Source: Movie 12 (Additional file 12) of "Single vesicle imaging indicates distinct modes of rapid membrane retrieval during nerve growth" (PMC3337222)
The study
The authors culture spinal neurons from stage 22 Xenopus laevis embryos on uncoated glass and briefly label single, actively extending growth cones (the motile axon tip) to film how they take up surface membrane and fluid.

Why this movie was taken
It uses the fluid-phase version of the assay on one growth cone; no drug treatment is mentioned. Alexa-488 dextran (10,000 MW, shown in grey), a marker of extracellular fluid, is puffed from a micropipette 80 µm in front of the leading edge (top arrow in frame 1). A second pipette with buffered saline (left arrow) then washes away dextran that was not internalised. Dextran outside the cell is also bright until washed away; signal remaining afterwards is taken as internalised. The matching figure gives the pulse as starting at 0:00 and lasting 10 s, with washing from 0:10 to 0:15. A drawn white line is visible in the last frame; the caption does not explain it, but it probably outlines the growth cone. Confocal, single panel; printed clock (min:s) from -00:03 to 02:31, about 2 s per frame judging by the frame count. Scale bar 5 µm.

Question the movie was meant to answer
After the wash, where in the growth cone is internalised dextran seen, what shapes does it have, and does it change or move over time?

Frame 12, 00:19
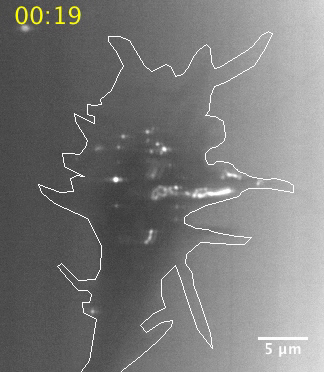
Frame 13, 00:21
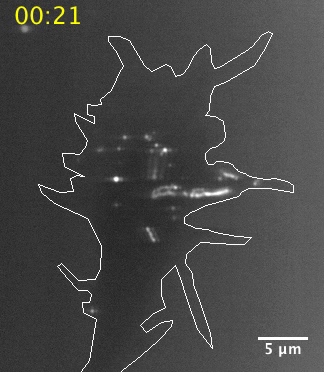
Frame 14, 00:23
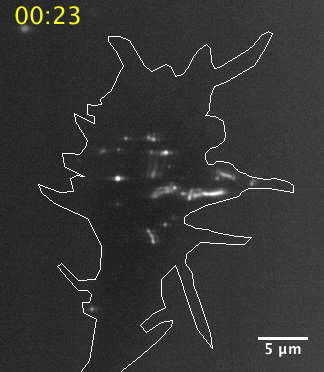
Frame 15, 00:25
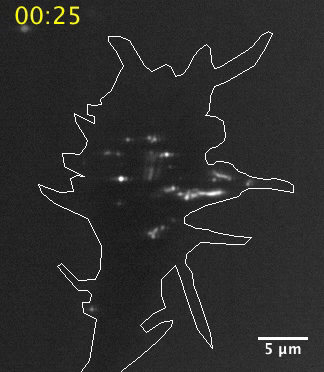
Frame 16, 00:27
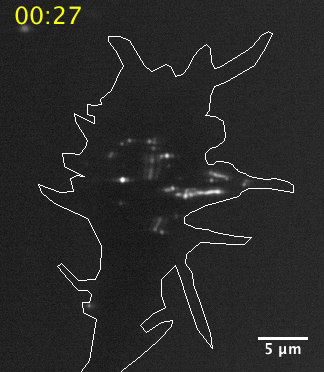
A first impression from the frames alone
Delayed, transient sideways convergence of endosomes, resembling one contraction episode. The dextran compartments are almost still at 00:17-00:21, begin moving inward at about 00:21-00:23, and have largely stopped by about 00:51. Their spread across the cell narrows from about 12-13 to 7 µm. They come in from both sides, and the rear tubule moves forward, so neither wash flow nor retrograde flow from the leading edge explains the pattern alone. On the wash side, the brightest punctum and a faint punctum 2-3 µm behind it drift inward together by roughly 0.5 µm between 00:21 and 00:27. That fits a shared moving network better than separate motor runs. From 00:21 to 00:35 the bright one averages only a few µm/min, within the usual range for actin flow. The start and stop suggest a contractile event rather than steady flow. It may have been provoked by the puff and wash, by the sudden membrane uptake, or by partial retraction of the cell. The trigger is inference.

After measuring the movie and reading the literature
Swallowed dye compartments drift inward from all sides
In one nerve growth cone, compartments that had just swallowed dye near the edges moved inward from both sides for about 40 seconds and gathered in the middle; this fits the ordinary inward flow the authors already describe better than a separate contraction, though neither was tested directly.

A growth cone takes up surrounding fluid into small compartments near its edges. In this movie those compartments then gather in the middle. The first reader saw a delayed, brief, two-sided squeeze and proposed one contraction episode. The decisive tests, imaging actin and myosin, blocking them, or filming without a puff, could not be run, so the cause stays untested.

The gathering is real in this one cell. The sideways spread of the dye more than halves between 0:19 and 0:51. The filopodial punctum on the right moves left by about 5.5 µm, and puncta on the left move right by about 1-2 µm. A bright spot off the cell stays put, and the dark shadow of the thick part of the cell is much the same before and after. Drift, wash push and retraction of the thick part are poor explanations; the thin margin cannot be judged.

The shared delayed start does not hold up. Of 8 structures followed, 5 are already moving inward by 0:21, and 3 start late. Everything before 0:17 is hidden by saturation. The stop is staggered: the bright left punctum stalls around 0:30, some 4 µm short of the centre, while the right side is still at full speed.

On the right, position predicts speed better than time does, though the two are correlated and a combined quadratic model fits equally well. That favours, without proving, a standing inward flow that slows near the central zone. Since this cell has edges on both flanks, such flow should come from both sides (inference). Movie 13, with membrane dye and no wash pipette shown, also converges: the left in 4 of 4 time blocks, the right weakly in 3 of 4. That is 1 of 5 other movies opened.

Several measurements speak for a time-varying pull. Two right-hand structures speed up until 0:31. At fixed positions the speed changes with time. After about 0:50 even puncta far from the centre stop moving inward, on few data, and a tubule in Movie 14 slows at about 0:40. The flow may have weakened, or late puncta may be free vesicles on microtubules.

The paper reports the main event: centripetal retrograde transport with fusion within one to two minutes, at about 10 µm/min for tubules, compared with actin flow. Fig 9B shows this same cell. Aplysia work describes the same actin conveyor. The contraction episode is not supported; the convergence is ordinary and already published.

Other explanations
1. A discrete contraction, or a transient strengthening of flow, provoked by puff, wash or uptake: about 0.15. For: right-hand structures speed up until 0:31; speed is near zero after about 0:50 even for outlying puncta; the S14B tubule drops from 0.23 to about 0.05 µm/s at about 0:39-0:43. Against: 5 of 8 structures share no delayed onset, stops are staggered, and S13 converges without a wash. A puff trigger is untested, since every movie that could be compared has a puff. A myosin role is untested.

2. Microtubule motor transport: about 0.12 for the main pattern, likely for parts. For: the rear tubule's late forward run (its 0.2 µm/s is the search limit of the registration; extents in a check agree), the bright left punctum's sudden departure at 0:45-0:47 (kymograph), late wandering puncta. Against for the bulk: slow, smooth parallel drift of neighbours.

3. Wash flow pushing structures: below 0.03. The right-hand structures move against the left-to-right stream and the off-cell spot is still.

4. Cell retraction, focus shift or drift: about 0.05. The shadow of the thick part is much the same before and after. Thin-margin retraction is not excluded, and focus was not measured separately.

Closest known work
Nearest: PMC3337222 (the source; opened as passages). Same movie, same centripetal transport, same speed, same comparison with actin flow. Left as new: only the measured timing (staggered stalls, near-zero inward speed after about 0:50), in one cell.

PMC3281045 (opened as passages): Aplysia growth cones; actin is transported centripetally, driven by leading-edge assembly plus myosin II in the transition zone. Same carrier as proposed here, but it studies actin, not endosomes. Its reference list names Zhang et al. 2003 on Rho-dependent contraction independent of peripheral flow; I did not read that paper.

PMC2912367 (not opened; title and abstract opening only): centripetal actin flow in T-cell synapses; similar idea, different cell.

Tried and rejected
- Stage drift: rejected by the stationary off-cell spot.
- Retraction of the thick cell body: shadow maps and row profiles much the same early and late.
- Wash push: directions oppose.
- First automatic tracker jumped between neighbours in the crowded centre; replaced by tighter tracking and window registration. Registration of the rear tubule hit its search limit with low correlation, so threshold extents were used.
- Time-only linear model of right-side speed fits worse than position-only, but the quadratic combined model ties.
- Point tracking in S13 was noisy and caught drawn arrows and membrane edges; replaced by window correlation, quantised at 0.33 px/s and including stationary membrane and arrows, so its speeds are approximate.
- The radial-speed test links nearest neighbours within 0.6 µm, so it can pair different puncta; its early speeds are below those from direct tracking.

